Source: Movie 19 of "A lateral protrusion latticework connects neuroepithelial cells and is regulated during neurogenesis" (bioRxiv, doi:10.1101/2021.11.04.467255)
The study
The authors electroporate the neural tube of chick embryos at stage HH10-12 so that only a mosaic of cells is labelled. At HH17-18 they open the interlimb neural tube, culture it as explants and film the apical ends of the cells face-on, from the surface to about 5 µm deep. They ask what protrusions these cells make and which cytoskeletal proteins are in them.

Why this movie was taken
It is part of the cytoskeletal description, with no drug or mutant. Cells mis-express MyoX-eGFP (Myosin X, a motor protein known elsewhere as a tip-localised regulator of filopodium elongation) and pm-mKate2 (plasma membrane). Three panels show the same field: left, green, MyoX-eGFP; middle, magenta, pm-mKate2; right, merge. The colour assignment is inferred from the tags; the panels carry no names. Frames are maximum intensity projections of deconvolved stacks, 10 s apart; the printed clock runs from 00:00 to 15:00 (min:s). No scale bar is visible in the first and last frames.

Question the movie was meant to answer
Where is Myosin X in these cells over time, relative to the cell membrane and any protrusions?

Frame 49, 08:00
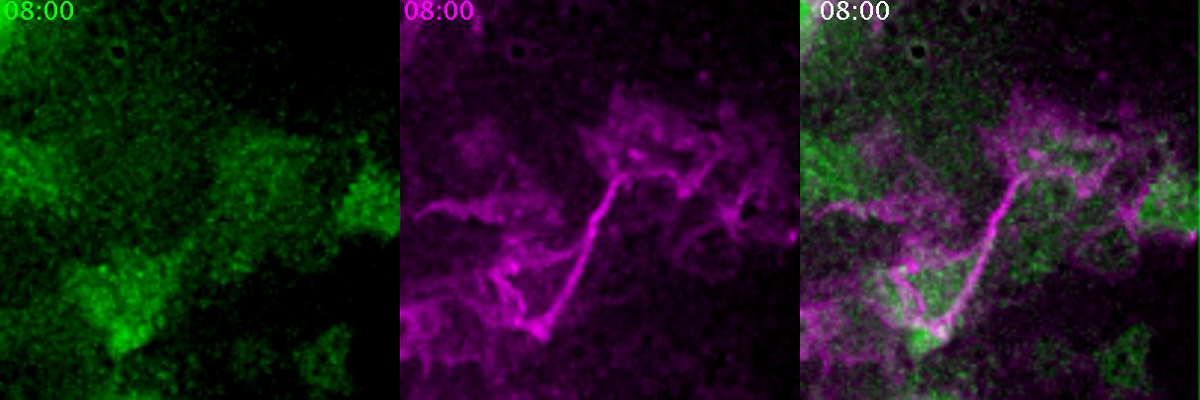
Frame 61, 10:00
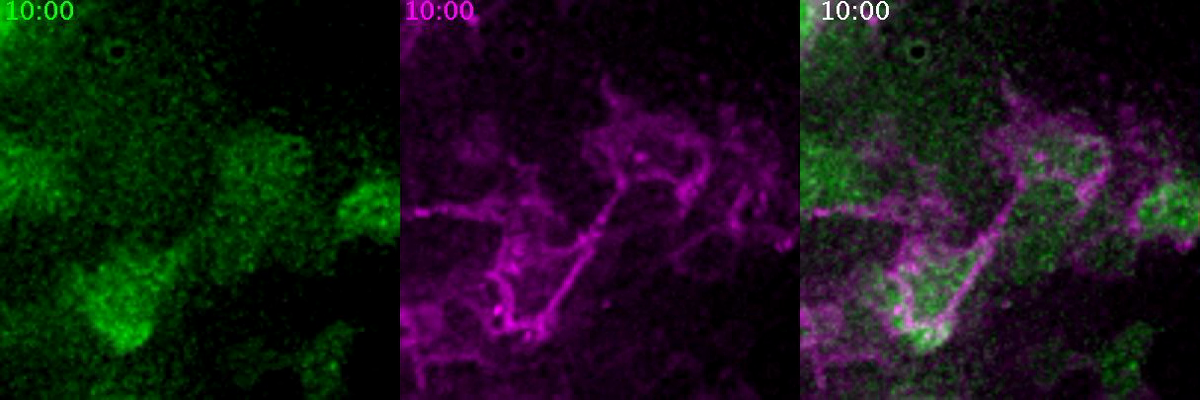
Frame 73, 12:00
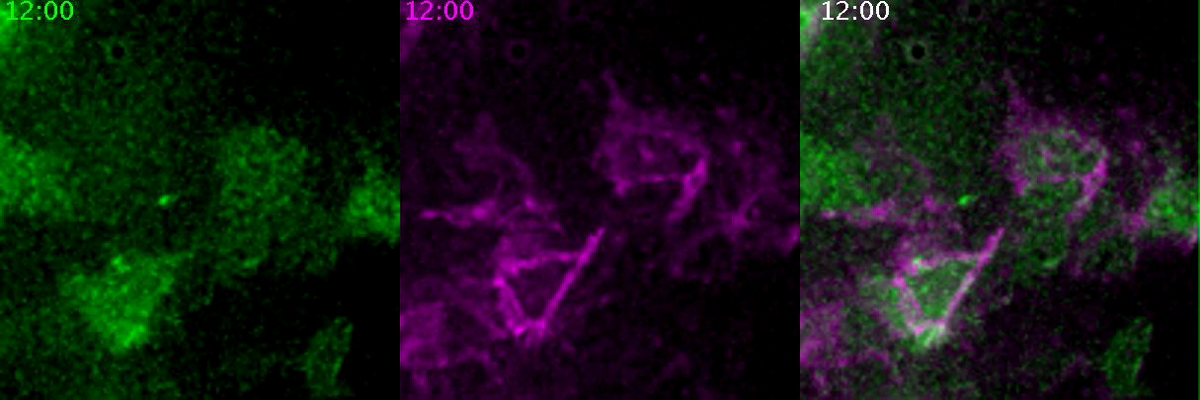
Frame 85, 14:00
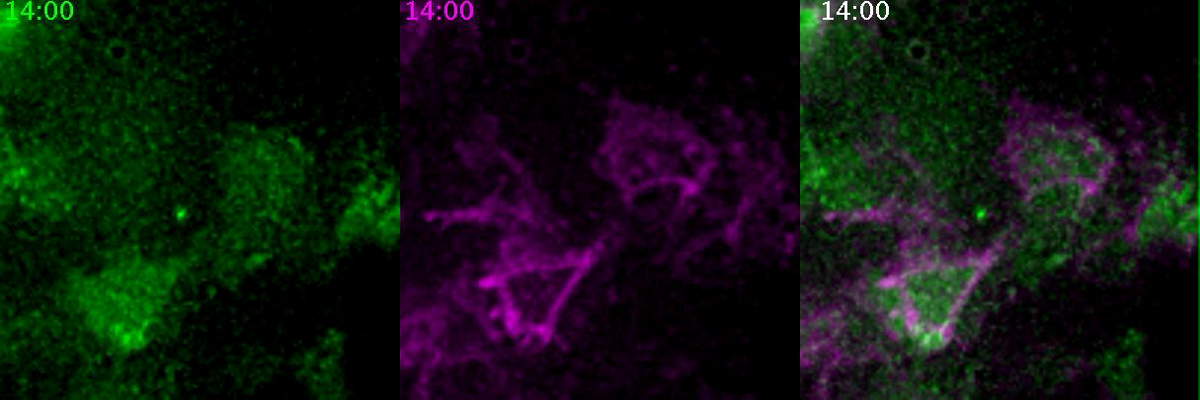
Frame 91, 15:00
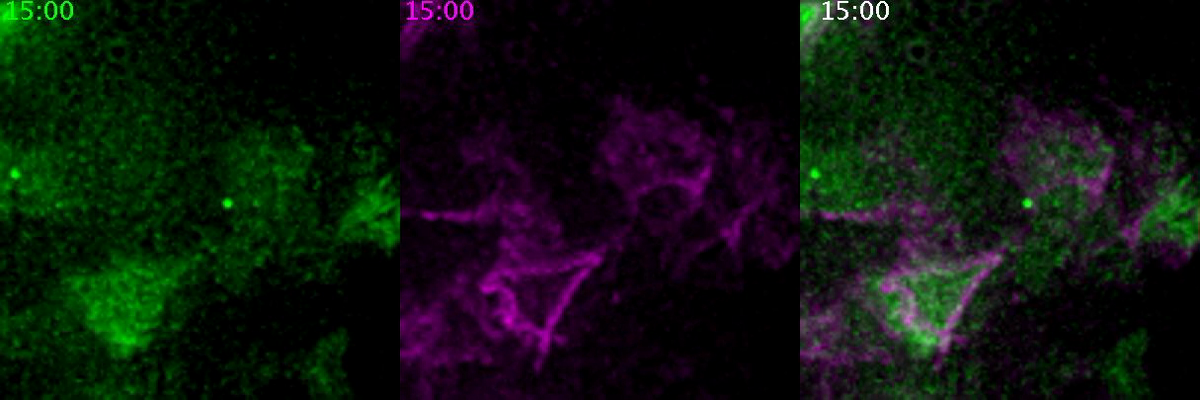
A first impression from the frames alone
A mobile MyoX punctum appears just after the bridge breaks and shuttles between its former partners. Frames: the membrane bridge is last seen near 11:00 and gone by 11:20. A compact MyoX-eGFP spot is faint by 11:30 in the same gap. It visits the fan side (12:00-12:20) and the wedge's upper edge near the stump (13:10), then runs almost straight from 14:10 to the uppermost cell's edge, close to where the bridge had been attached. Other work places Myosin X at filopodium tips, and chick neuroepithelial cells can also shed apical membrane. Inference: the spot could be the tip of a filopodium too thin for pm-mKate2 to show, searching for the lost partner, or cargo or a fragment released by the break. The timing may be coincidence (one event), and a fragment of labelled membrane should carry pm-mKate2, which is not evident.

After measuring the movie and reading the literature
Motor-protein spot wanders between cells, owner unknown
In this one movie a bright spot of the motor protein Myosin X appears 10-20 seconds after a membrane bridge between cells separates and roams the gap for three and a half minutes; the authors already describe Myosin X at tips of separate long protrusions in this movie, and one event cannot tie the spot to the break.

One spot after one bridge separation was examined (n = 1). Depth, attachment and cause cannot be tested on these projections.

The spot is real. Nothing in the gap exceeds 8.3 robust SD in frames 1-69; a faint spot appears at frame 70 (11:30), reaches 20 SD at 71 and about 27 later. It is seen in 20 of the 22 frames 70-91. It passes the fan side (f75), lies beside the wedge stump (f80), and in 84-91 runs nearly straight to the upper cell's edge (net/path 0.93), while the tissue shifts only 0.2 px per frame. The first reader's account needs one correction: at 82-83 no compact spot is seen. At 82 a curved line of MyoX signal lies in its place, and at 84 the spot returns with a faint line beside it. One continuous object is likely, not shown.

The bridge does go first: its link is last visible at 67-68. An onset so close has a chance of about 0.02 if onset were uniform, but that is judged after the fact from one event. The spot starts to one side of the old attachment and moves away; the gap was open without a spot in frames 1-28; another spot appears far off at frame 91; isolated spots occur in another MyoX field.

The best fit is a Myosin X cluster on the tip of a thin filopodium, about 0.65. For it: directed turns and runs, the line at 82, and no isolated spots in three measured VASP or pm-eGFP movies, planted spots being recovered every time. Against it: no shaft in most frames, and little labelled membrane near the spot in 16 of 19 tracked frames. pm-mKate2 has lost about three quarters of its signal, so this is weak. EB3 comets also trigger the detector. A free luminal particle (0.2) or a piece of the bridge (0.1) stay open. The spot is brighter than green on the bridge ever was at frames 42-68.

The paper reports the kind of object: Myosin X 'at the tip of a separate set of longer dynamics protrusions, the origin of which was difficult to determine (Movie 19)'. MYO10-tipped extensions that scan neighbours are known in culture. Left over is only this track's path and timing. The filopodium-tip half of the interpretation is plausible and in print; the search for a lost partner is unsupported beyond timing.

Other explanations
(1) Unattached particle in the lumen carrying MyoX, or debris: 0.2. For: no visible attachment in most frames, far from labelled membrane, no depth data; Fig 2F spots also look free. Against: persistent runs with turns (slow flow is not excluded), line at f82. (2) Fragment or vesicle released by the break: 0.1. For: onset 1-2 frames after the link is lost; if onset were uniform over the movie, chance about 0.02, but post hoc and n = 1. It is brighter than green on the bridge (smoothed peak 210 at f71 against at most 114 on the bridge, f42-68), which speaks against simple release of bridge content though not against condensation. Also against: starts beside the bridge, moves away, no magenta; another isolated spot appears at (15,174), f91, with no bridge there. (3) Former partner searching for its lost contact: 0.05. For: passes the stump and ends near the former attachment. Against: also visits the fan; owner unknown; n = 1. (4) Noise, duplicate frame or drift artefact: rejected.

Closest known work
Nearest: PMC8995095 (passages opened), the published source paper: same movie, same tip-localised MyoX; what is left is only this track's path and its timing after the break, n = 1. PMC7968926 (passages opened): MYO10-GFP-tipped cytonemes scan a neighbouring cell and form connections in cultured NIH3T3 cells; same behaviour, other tissue. PMC11527427 (passages opened): Myo10 tip puncta in U2OS cells, median speeds 160 nm/s elongating, 110 nm/s retracting. PMC5651867 (passages opened): Myosin X filopodia extend in cycles with sharp direction changes; cultured cells. PMC5653239 (passages opened): apical abscission sheds apical membrane in chick neuroepithelium; a different event.

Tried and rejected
First script failed on an import. First isolated-spot detector missed its planted spots in Movies 12 and 18, so its zeros were discarded and it was replaced by one recovering 60/60. Measurements against my reading: detector also fires on EB3 comets and on single-frame spots at f6 and f61 in Movie 19; frame 83's line is within noise, and the frame 82 score (8.0) barely exceeds frames 89 (7.8) and 73 (7.3), where the spot itself inflates it; spot mostly far from labelled membrane; onset so soon after the break has chance about 0.02 under a uniform model. My automatic track mis-assigned f82-83 (steps of 27, 46 and 48 px); those positions are not used. Magenta co-localisation late is uninformative because of bleaching. Planted spots were brighter (1.3x the 99.5th percentile) than a dim MyoX spot might be. The random-walk test does not exclude flow.

